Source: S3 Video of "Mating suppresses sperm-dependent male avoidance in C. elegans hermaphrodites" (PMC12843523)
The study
The author puts one hermaphrodite (or female) and one male on an agar plate with a small, thin bacterial lawn, films them for 60 min and measures by image analysis their speed when apart and when in contact, comparing animals that differ in sperm status.

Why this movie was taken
It shows a pair with a spe-26(hc138) hermaphrodite, a temperature-sensitive sperm-defective mutant grown without males at 22°C for about 24 h from L4, so that it lays only unfertilized eggs. The partner is an adult CB4088 him-5(e1490) male. The larger animal is the hermaphrodite, the smaller the male. Single panel, greyscale camera image, no fluorescent marker; worms look bright on dark. The faint large circle is probably the lawn edge, but it is not labelled. Recorded at 1 frame per s, shown at 20x speed; only moments when the animals are near each other are kept, so time may jump. No printed clock. Scale bar 1 mm.

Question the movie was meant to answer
How do a sperm-deficient hermaphrodite and a male move when near or touching each other, and does the hermaphrodite's movement change with contact?

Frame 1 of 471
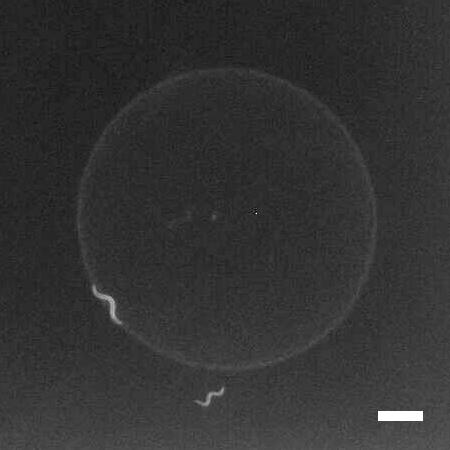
The two animals start apart, each in its own crawling posture: the hermaphrodite, about 1 mm long, lies on the ring that is probably the lawn edge, while the smaller, thinner male is just outside it, roughly 2 mm away. Both bodies hold S-shaped bends, the posture of normal undulation, in which motor neurons contract dorsal and ventral body-wall muscle in alternation and the bends push against the agar. One frame cannot show which way either is heading, or whether they have sensed each other.

Mating normally depends on the male: he is drawn by hermaphrodite pheromones, recognises her by touch and chemical cues through sensory rays in his tail, then backs along her body to find the vulva. A self-fertile hermaphrodite makes her own sperm and, in other work, often crawls away from males. This spe-26 hermaphrodite makes defective sperm, so her oocytes go unfertilized and only mating could give her offspring. In other work, animals lacking functional sperm resist males less and attract them more, probably because sperm status feeds back from the gonad onto behaviour.

The experiment asks whether her locomotion changes when he touches her. Slowing would make his tail search easier; sprinting would hinder it. For now, this is the pre-contact state.

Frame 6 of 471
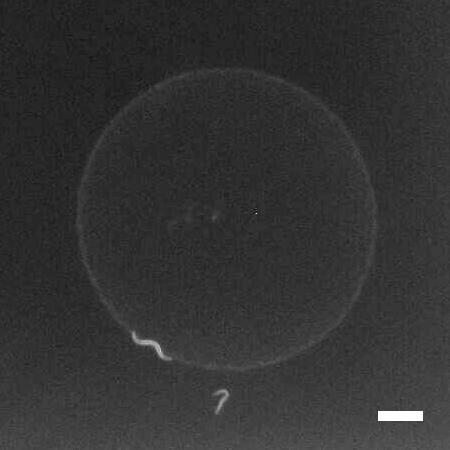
The hermaphrodite is cruising forward along the probable lawn edge, and her travel, more than his, has brought the pair closer: the nearest gap has about halved, to roughly 1.2 mm. She covers about 1.3 mm in 5 s, near 0.25 mm/s, with similar steps each second. Her S-bends change phase as she advances, as expected when alternating dorsal and ventral muscle contractions pass along the body. This is brisk for a worm on food, and gives a pre-contact speed to compare with later contact. Following the edge probably reflects sensing of food or surface there; the frames cannot show that she is seeking the male.

The male stays near his starting place and turns sharply. His body folds into a deep bend and slides through it, so the leading end, probably his head, now points away from the lawn. This could be ordinary reorientation or local search driven by her scent, but it is not yet a directed approach.

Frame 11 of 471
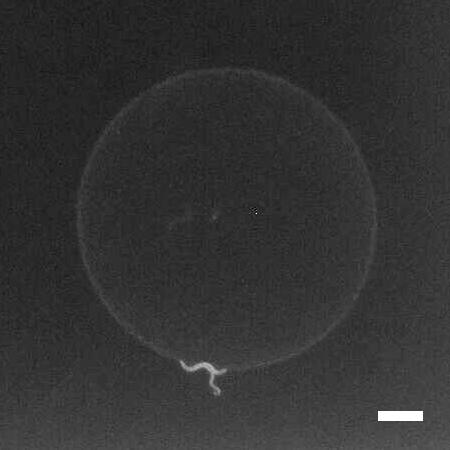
The pair makes first contact, which both animals bring about. The male uncurls his bend and moves toward the lawn edge as the hermaphrodite keeps crawling along it. The gap falls to about 0.3 mm within 2 s, and about 2 s later one end of his body meets her leading end. His approach could be guided by her scent, but she was already heading his way, so chance could also explain it.

He advances with the end opposite the one I called his probable head, so either he reversed or I misidentified it. His far end curls into a tight loop just before contact and stays bent. It could be a ventral tail curl or a deep head turn; until head and tail are clear, this is touch, not proven tail search.

Her speed stays near 0.25 mm/s. One second after first touch she has slid past his contact point, now behind her leading tip, with no clear pause, reversal or sprint. That is too brief to judge her response.

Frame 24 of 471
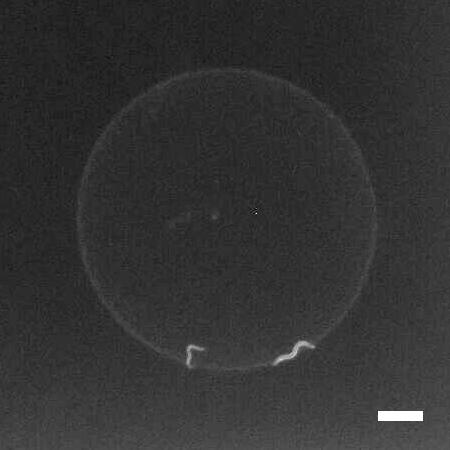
The first encounter ends without mating: the hermaphrodite keeps crawling forward along the probable lawn edge, and the male loses her. He crosses over or under her body to the inner side while she slides past, so the contact point shifts rearward. By about 4 s after the previous frame he lies only against her rear, and within 2 s more they are apart. No sustained backing along her body or vulval stop is visible, so this was probably a crossing that never became a tail search, or a failed one.

Her average speed is about 0.16 mm/s, below the earlier 0.25 mm/s. The slowing is modest and continues after separation, so contact might have caused it, but one encounter cannot show that. She neither stops nor sprints.

The male does not chase her. He folds and unfolds in deep bends near the separation point while the gap widens to about 1.6 mm. This fits local search after losing a mate, though ordinary reorientation would look similar.

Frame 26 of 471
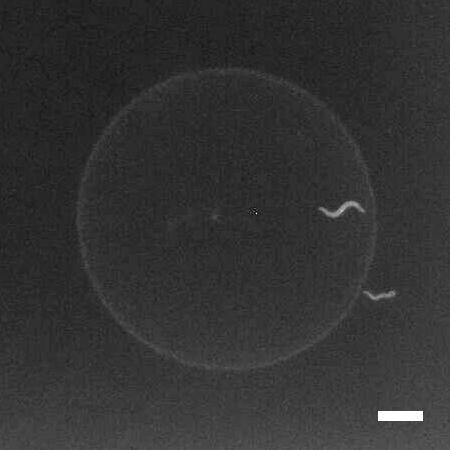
The first encounter closes with the male unfolding from his turn and heading the way the hermaphrodite is crawling. He advances about 0.2 mm in the last second before the cut, and she moves at about the same rate, so the gap stays near 1.6 mm. That softens my earlier remark that he does not chase her, though one second cannot separate pursuit from the end of a turn.

The film then jumps to a later approach: the hermaphrodite is displaced by over 3 mm and the male by over 4 mm, too far to crawl in a second. The omitted stretch probably means they drifted apart, so the first touch did not hold them together.

Both are again out of contact, about 1.8 mm apart. She lies inside the probable lawn in a smooth, regular undulation; he is just outside its edge, with his blunter end, possibly the tail, away from it. Neither heading is yet readable, so this is a fresh pre-contact state.

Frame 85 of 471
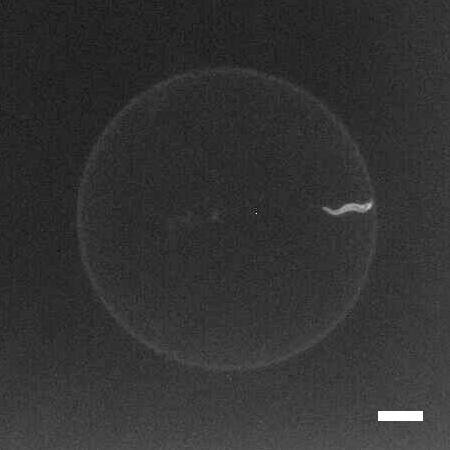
This second encounter becomes a lasting contact, and the hermaphrodite at first shuttles and only later almost stops. Before any touch she runs outward about 0.7 mm, her leading end overshooting the probable lawn edge, then backs up the same distance in 3 s while the male is still more than 0.6 mm away. The loss of food or change of surface probably triggers this reversal, and the outer end that led the run is probably her head. The male covers most of the gap, about 1.5 mm in 9 s, which favours scent guidance though chance remains possible.

He crosses her edge-side half so that part of him projects beyond her, then that part draws back and he lies alongside. This could be backing with his tail against her. Meanwhile she shuttles out and in twice by roughly 0.3 to 0.6 mm, so touch does not arrest her at once. From about 35 s into the stretch she hardly moves for some 18 s, then shifts slightly inward.

Her undulation is suppressed far more than in the first contact. It could be her response to his touch, or partly his grip. His alignment fits a tail near her mid-body, where the vulva lies, but tail and spicules cannot be resolved, so copulation is not shown.

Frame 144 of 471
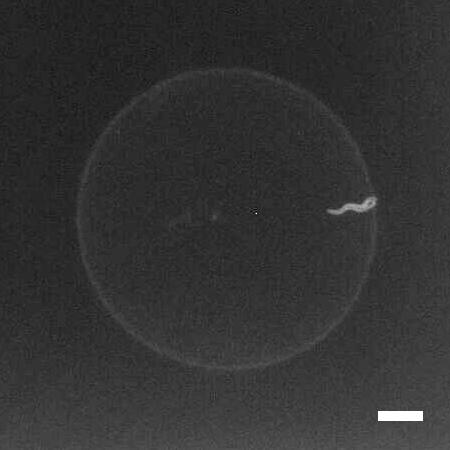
The contact holds, and the hermaphrodite stays almost immobile while one or both animals keep bending at their edge-side ends. Over about 59 s, if no time was cut, she shifts outward by only about 0.1 mm; at her pre-contact speed she would have covered about 15 mm. Her mid-body and inner end keep nearly the same bends, so no sustained travelling wave is driving her forward. This strengthens the case for a lasting arrest rather than a pause.

The edge-side ends fold sharply about 20 s in, straighten, and later part to leave a small gap. These are probably head movements, so the pair is not rigid, but I cannot assign each bend to one animal.

The male remains aligned with her outer half, which fits his tail being kept near her vulva, perhaps during probing, insertion or sperm transfer; none can be resolved. Her stillness could reflect touch- or secretion-evoked inhibition of her locomotor circuit, physical holding, or ordinary dwelling on food.

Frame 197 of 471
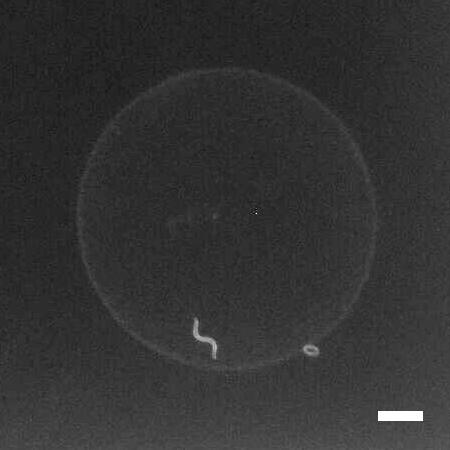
The long contact ends here, as the hermaphrodite pulls away. For about 36 s more she makes only small shifts while the edge-side ends keep bending. Then her inner end begins to lead: she draws the pair inward for several seconds, slides along him and slips free of his inner end. She was therefore already crawling before they parted, though whether his spicules had been inserted or withdrawn is not visible.

Once free she travels at about 0.3 mm/s. Her inner end had trailed when she first crawled out to the lawn edge, so she probably leaves backwards. Within about 4 s her trailing end curls into a tight loop, after which she sets off on a new course. This resembles a long reversal ended by an omega turn, the manoeuvre by which worms in other work retreat from touch and redirect themselves [PMC3614513]. Her head would then have been at the edge-side end, so both animals' heads could have made the bending there.

Her prompt recovery suggests a reversible suppression of undulation tied to contact. The male stays within about 0.3 mm of where they had lain, shuffling to and fro; fatigue or post-ejaculatory quiet could explain this.

The animals are then about 3 mm away, after a probable cut. She undulates inside the lawn edge, while he is coiled about 2 mm from her.

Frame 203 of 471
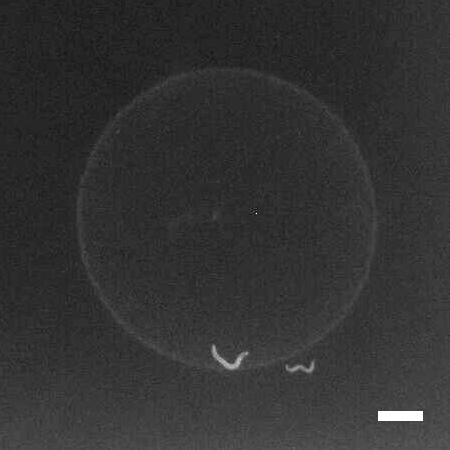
Both animals are moving toward a third encounter, and the gap between them roughly halves, from about 2 mm to 1 mm, before any touch. The male's coil proves to have been a tight turn rather than rest: he holds it for about a second, then uncurls, and his leading end sweeps outward and round until he undulates just outside the probable lawn edge, facing her. This resembles an omega turn, in which strong ventral contraction folds the body so that the worm can redirect itself. It could be scent-guided, but a random turn might produce the same heading.

The hermaphrodite crawls outward, slows when her leading end reaches the edge, and curves along its inner side toward him. Her body advances about 0.1 mm/s on average, well below her earlier 0.25 mm/s. Because this slowing precedes contact, sensing the food boundary or making the turn probably explains it better than his touch does. Any slowing after contact should be judged against this lower baseline.

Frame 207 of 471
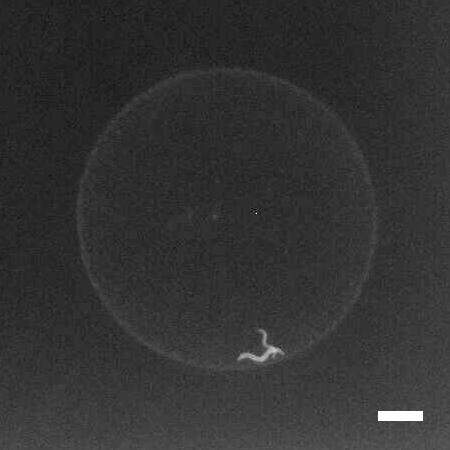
The third encounter begins as a nearly head-on meeting, with both animals crawling toward each other and touching about 2 s after the previous frame. The hermaphrodite has recovered her usual undulation and advances along the inner side of the lawn edge at nearly 0.25 mm/s. That speed is the better baseline for this contact, so the 0.1 mm/s I proposed probably reflected only her turn at the edge. The male undulates in from outside, his leading end meets hers, and he then slides across it into the lawn.

By the last frame, his rear half lies against her leading end. Because he appears to have crawled forward, this trailing part is probably his tail, where sensory rays could detect her cuticle and trigger backing along her body. No backing is visible yet.

She moves on at about 0.2 mm/s in the first second of contact, then slows to roughly 0.1 mm/s. This could be touch-evoked inhibition starting, his body obstructing her, or an ordinary fluctuation.

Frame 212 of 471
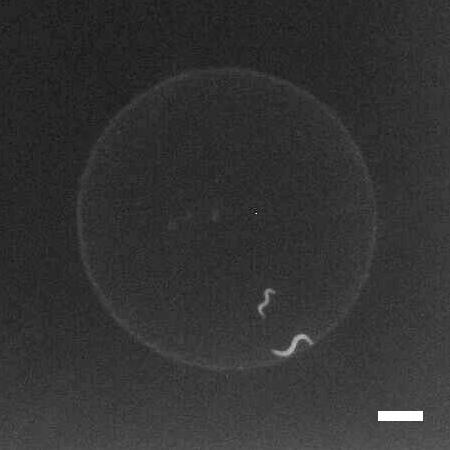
The third encounter breaks off after only about 3 to 4 s of contact, because the male crawls on rather than starting mating. His trailing part still lies across the hermaphrodite one second after the previous frame, then clears her body in the next. He keeps undulating forward into the lawn at roughly 0.2 mm/s, without reversing or backing along her, and the gap widens to about 0.8 mm. If that trailing part was his tail, contact there failed to trigger the mating response. The sensory rays may have touched her too briefly, or his drive may be low after the long contact. In other work, males are less responsive for a time after ejaculation, but ejaculation was not shown here.

The hermaphrodite neither stops nor sprints, and follows the lawn edge at about 0.15 mm/s, still propagating bends. Her speed stays modestly reduced after he leaves, which weakens my suggestion that touch-evoked inhibition or obstruction was slowing her. Brief contact alone is evidently not enough for arrest; sustained engagement by the male may be required.

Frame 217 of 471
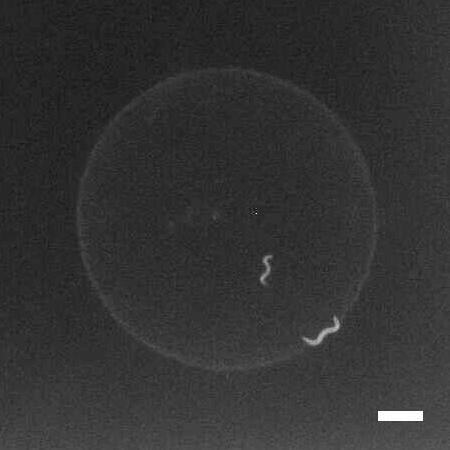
The third encounter now dissolves into independent crawling. The animals travel on diverging paths, and the nearest gap roughly doubles from about 0.8 to 1.5 mm. The male hesitates for about a second, with almost no net advance, then undulates deeper into the lawn at close to 0.2 mm/s. He does not turn back towards her. The brief hesitation could be a short-lived search response after losing contact, but spontaneous pauses are also common in crawling worms. His departure fits low mating drive after the long contact, or simply a failure to recognise her.

The hermaphrodite keeps following the edge, averaging about 0.14 mm/s, with bends still passing back along her body and only a one-second dip in speed. Her locomotor circuit is clearly active: she is neither arrested nor fleeing. Staying near this speed well after separation suggests that ordinary fluctuation, perhaps from feeding or edge-following, accounts for modest slowing as readily as a lingering effect of touch.

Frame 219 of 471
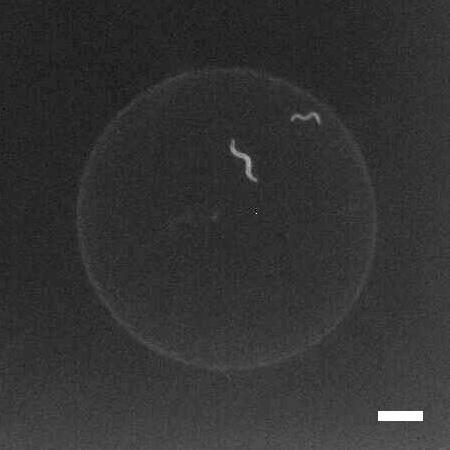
The third encounter ends with both animals still crawling apart, and no mating attempt follows. In the last second before a probable cut, the male undulates deeper into the lawn at about 0.25 mm/s while the hermaphrodite follows the edge at about 0.2 mm/s. The gap widens to roughly 1.6 mm. Her speed is thus near its pre-contact value about 10 s after he left her. One step cannot separate fading touch inhibition from ordinary fluctuation, but it shows that her motor circuit is fully capable of brisk crawling.

The animals then appear in a new place: she is displaced by about 4 mm and he by about 3 mm, far too much for one second, so time was probably cut. Both now lie inside the lawn in S-shaped undulating postures, about 1.2 mm apart, with him nearer its edge. Because only nearby moments were kept, this renewed proximity does not by itself show attraction. Neither heading is readable yet, so it is another pre-contact state.

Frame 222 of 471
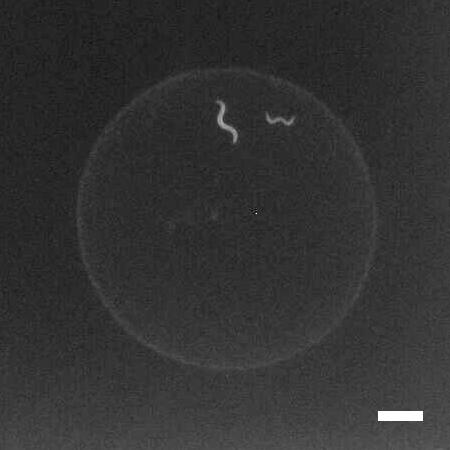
A fourth approach is under way, with both animals crawling steadily and the gap falling from about 1.3 to 0.8 mm without contact. The hermaphrodite heads outward at about 0.3 mm/s in even steps, alternating her S-bends as she goes. This is slightly faster than her earlier 0.25 mm/s, so it is the better baseline for the coming encounter. Because the pace is already set in the first second and stays constant, ordinary roaming explains it as well as escape from a male she has sensed.

The male undulates inward at roughly 0.2 mm/s on a line toward her. Most of the closing happens in the first two seconds. It then slows because she is crossing ahead of him and his path now points at her rear half. His heading fits renewed scent-guided search, which would mean his mating drive is not wholly lost, but a chance convergence looks the same. Since she is faster, he may miss her unless one of them turns or she slows.

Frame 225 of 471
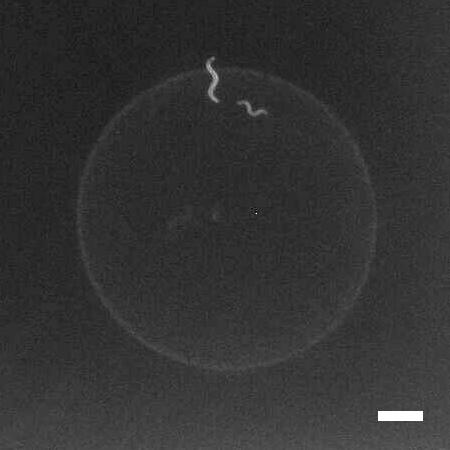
The fourth approach continues without contact, and the male now bends his course outward, the way the hermaphrodite is crawling. The gap between his leading end and her rear shrinks steadily from about 0.8 to 0.45 mm. His speed stays near 0.2 mm/s, but his path, at first across the lawn toward her, swings gradually outward behind her tail. This matching curve makes scent-guided steering more plausible than straight chance convergence, though ordinary drift in heading could produce a similar arc over 3 s.

The hermaphrodite keeps up an even 0.3 mm/s or slightly more, and her leading end crosses the probable lawn edge in the last second. She neither pauses nor turns there, unlike at the start of the third encounter, so the boundary does not always slow her. Her pace was set before he steered in behind her and does not rise as he nears, so this looks more like roaming than escape. Because she is faster, a pursuit from directly behind would fail.

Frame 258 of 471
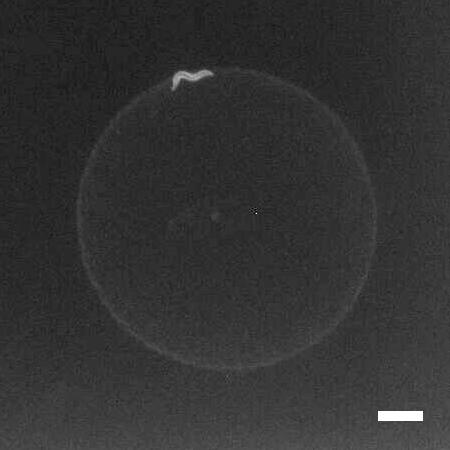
The fourth approach becomes a sustained contact, and the hermaphrodite's fast outward run gives way to back-and-forth shuttling. About 3 s in, her head has overshot the probable lawn edge when the male's leading end touches her rear. Within a second she reverses, backing more than 0.5 mm into the lawn, so he slides forward along her and lies alongside. In other work, touch to the rear usually drives worms forward, and she made a similar overshoot and reversal before the second contact with no male touching her. The edge is therefore the likelier trigger, though his touch may contribute. Her reversal is what let him catch a faster animal.

She then advances outward again, reverses about 0.6 mm within 2 s, turns and leads along the edge with her rear following round the bend, and hardly moves in the last few seconds. The joined pair averages about 0.1 mm/s, with brief bursts as fast as her roaming. Contact has thus broken up her long run, but it has not yet suppressed her undulation.

The male keeps hold through every shift, which argues against lost mating drive and fits tail search or vulval contact. The two outer ends splay apart at times, probably both heads, but tail and spicules are unresolved, so mating is not shown.

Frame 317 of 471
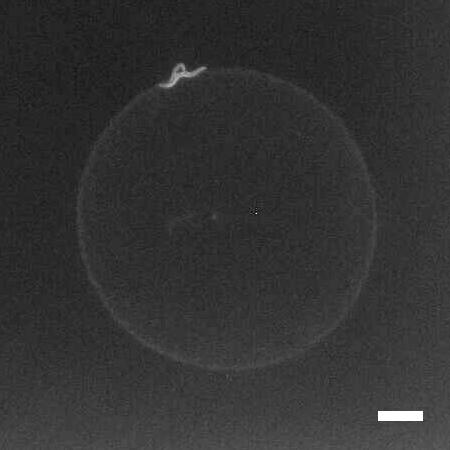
The fourth contact persists, and the hermaphrodite keeps shuttling until she settles in the last seconds. The joined pair slides about 0.5 mm into the lawn over 20 s, returns to its starting place in the next 19 s, goes slightly further, then shifts inward again. The bends repeat as they return, so she is probably alternating short forward and backward bouts along one track. Net travel over 59 s is only about 0.3 mm, against about 18 mm at her pre-contact speed: her motor circuit still moves her, but without a sustained run. For the final 6 s or so the pair is almost still.

The male stays with her throughout. His body briefly loops round her rear end about 13 s in, and a second loop forms at her head-side end about 6 s later. These loops probably belong to a search for the vulva, since in other work a male who backs to the end of his mate curls his tail ventrally and turns to her other side [PMC2715377]. Over the last 20 s a loop arches clear beside her mid-body, probably part of the male held at both ends against her. The pair quietens as that loop becomes steady, which fits a tail that has found its place, but insertion is not shown.

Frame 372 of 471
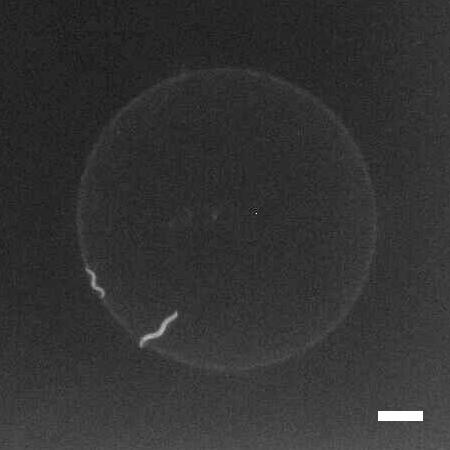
The near-complete arrest of the fourth contact lasts about 40 s before it ends. In that time the joined pair shifts by only about 0.1 mm, and the hermaphrodite's body keeps nearly the same bends. The loop beside her mid-body also persists, which fits the male anchored by his tail while part of his body arches clear. Prolonged vulval contact or sperm transfer would fit, but neither is resolved.

The loop then opens as one end of the male lifts free. She begins to undulate while still touching him and is clear within about 4 s. Unlike the backward exit from the second contact, she probably leaves head first, since the leading end is the one that led her turn along the edge. She crawls just outside the lawn edge at about 0.2 mm/s, then slows almost to a stop some 8 s later. Her suppression is thus reversible and tied to contact, but this recovery is short-lived.

The male stays where they had lain. Within 3 s of parting one end curls into a ring, and within another 4 s or so his whole body is a tight coil. Such sustained one-sided contraction could be his mating tail curl persisting without a partner, but head and tail are unresolved.

Both animals then appear over 5 mm away and about 1.2 mm apart, after a probable cut. Each holds crawling bends at the edge, with headings unclear.

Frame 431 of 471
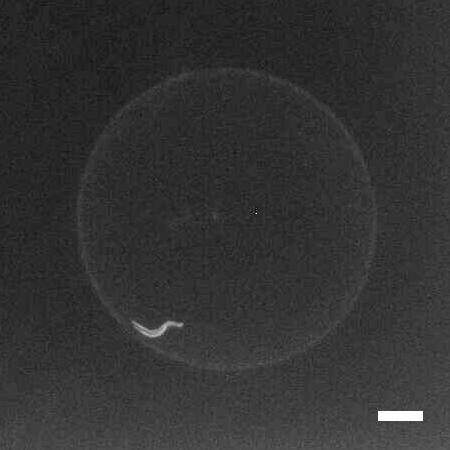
A fifth encounter becomes another sustained contact, and here the male's tail-first search can be followed. He travels about 1.5 mm along the edge in 9 s and crawls past the hermaphrodite's outer tip until his rear part lies on it. He then stops advancing and reverses: over the next 9 s or so the half that had passed her withdraws, and he ends up lying along her outer half. This is the response to contact described in other work, in which the male presses his tail to his mate and backs along her [PMC2715377].

She was already slow. In the 9 s before touch she moved about 0.25 mm inward and came back, so she was dwelling or reversing, and touch cannot explain all her low mobility. Once he is aligned the pair drifts outward, then shifts about 0.3 mm inward in two or three short steps. For roughly the last 20 s it hardly moves: her main bend stays in place, and only the ends bend or extend into two parallel tips. Undulation along most of her body is then suppressed while local bending persists.

The sequence of backing, then small shifts, then stillness fits a tail search that ends at or near the vulva. His tail and spicules remain unresolved, so insertion is not shown.

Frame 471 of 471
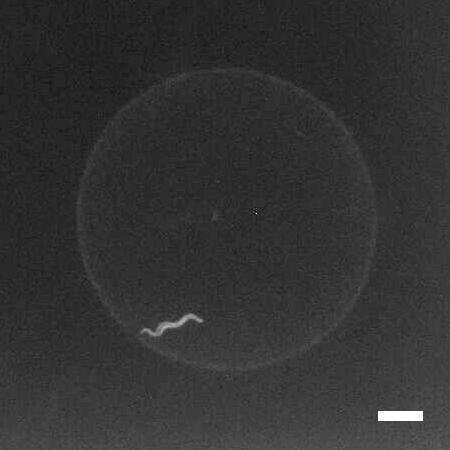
The fifth contact holds to the end of the film, but the hermaphrodite's arrest gives way to slow back-and-forth shifts. After a further slight shift and about 10 s almost in place, the pair slides roughly 0.3 mm inward within 6 to 7 s, drifts about 0.2 mm back outward, then inward again. Her inner bends change shape as they move, so her motor circuit is probably producing short forward and backward bouts, as in the fourth contact. Her undulation is restrained, not abolished: the pair averages about 0.035 mm/s and never exceeds about 0.1 mm/s, against 0.3 mm/s when she was roaming.

The male stays aligned through each shift, so he moves with her or is attached. At the end his thin body projects past her outer end, perhaps as he repositions or begins to slip off; insertion remains unresolved.

Across this pair, brief touches left her crawling, whereas each sustained contact coincided with strong slowing. Whether her sperm defect causes this needs the sperm-bearing comparison.

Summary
Mating depends on a male finding a hermaphrodite by scent and touch, then searching her body with his tail for the vulva; her crawling helps or hinders this. Times are seconds of retained footage (1 frame/s), with likely cuts just before 26, 197, 219 and 372 s. Apart, the hermaphrodite usually undulated at 0.15–0.3 mm/s, often along the probable lawn edge. The first contact (10–15 s) was a crossing, and she crawled on, modestly slower. In the second (35–187 s) she shuttled for about 25 s, nearly stopped until about 180 s, then pulled away, probably in a long reversal followed by an omega-like turn. The third (205–208 s) was brief and she kept crawling. The fourth (228–361 s) brought shuttling until about 310 s, near-arrest to about 357 s, and a departure probably head first; the male stayed and coiled tightly. In the fifth (from 381 s) the male visibly backed along her, and she alternated near-stops with slow shifts to the end. Insertion and sperm transfer were never resolved.

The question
Partly answered. Her movement clearly falls only in sustained contact. The larger animal's median speed when apart was about 0.16 mm/s, against about 0.03 mm/s for the joined pair; the longest near-still run lasted about 30 s (within frames 310–357). Slowing did not come at first touch: shuttling preceded stillness in the second and fourth contacts. In brief contacts (frames 10–15 and 205–208) she slowed modestly and never sprinted away. The companion film of a sperm-bearing N2 hermaphrodite differs in the expected direction: her speed apart is similar (about 0.15 mm/s), but the joined pair keeps moving at about 0.1 mm/s, contacts last at most about 70 s, and no near-still run exceeds about 10 s. With one pair each, and joined-pair motion standing in for hers, this is suggestive only; touch, his grip and food remain possible causes. It fits other work in which sperm-defective hermaphrodites mate more readily [PMC3789810], even though spe-26 hermaphrodites alone roam more than wild type [PMC10810530].

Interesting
1. Sustained contact moves between shuttling along one track and near-arrest (frames 35–180, 228–357, 381–471). Stillness may begin when his tail settles at the vulva: in the fourth contact it coincides with a steady loop in his body. Moderately sure of the pattern, unsure of the cause. Test: higher-magnification filming of his tail with calcium imaging of her command interneurons.

2. As the second and fourth contacts ended, she was crawling before he was off her and was free within about 4–7 s, while he stayed put. This suggests rapidly reversible inhibition in her and perhaps post-mating quiet in him; his tight coil after the fourth is unexplained. Fairly sure of the sequence, which occurred twice; whether he disengages first is unknown. Test: labelled male sperm to score transfer, and males unable to insert spicules.

3. All three sustained contacts formed at or near the probable lawn edge. Before the second she overshot the edge and reversed untouched; at the fourth she overshot it and reversed as he touched her. Such edge reversals may let males catch a faster animal. This is weak evidence, since she often followed the edge and the third, brief contact began there too. Test: compare uniform lawns, edged lawns and no food.

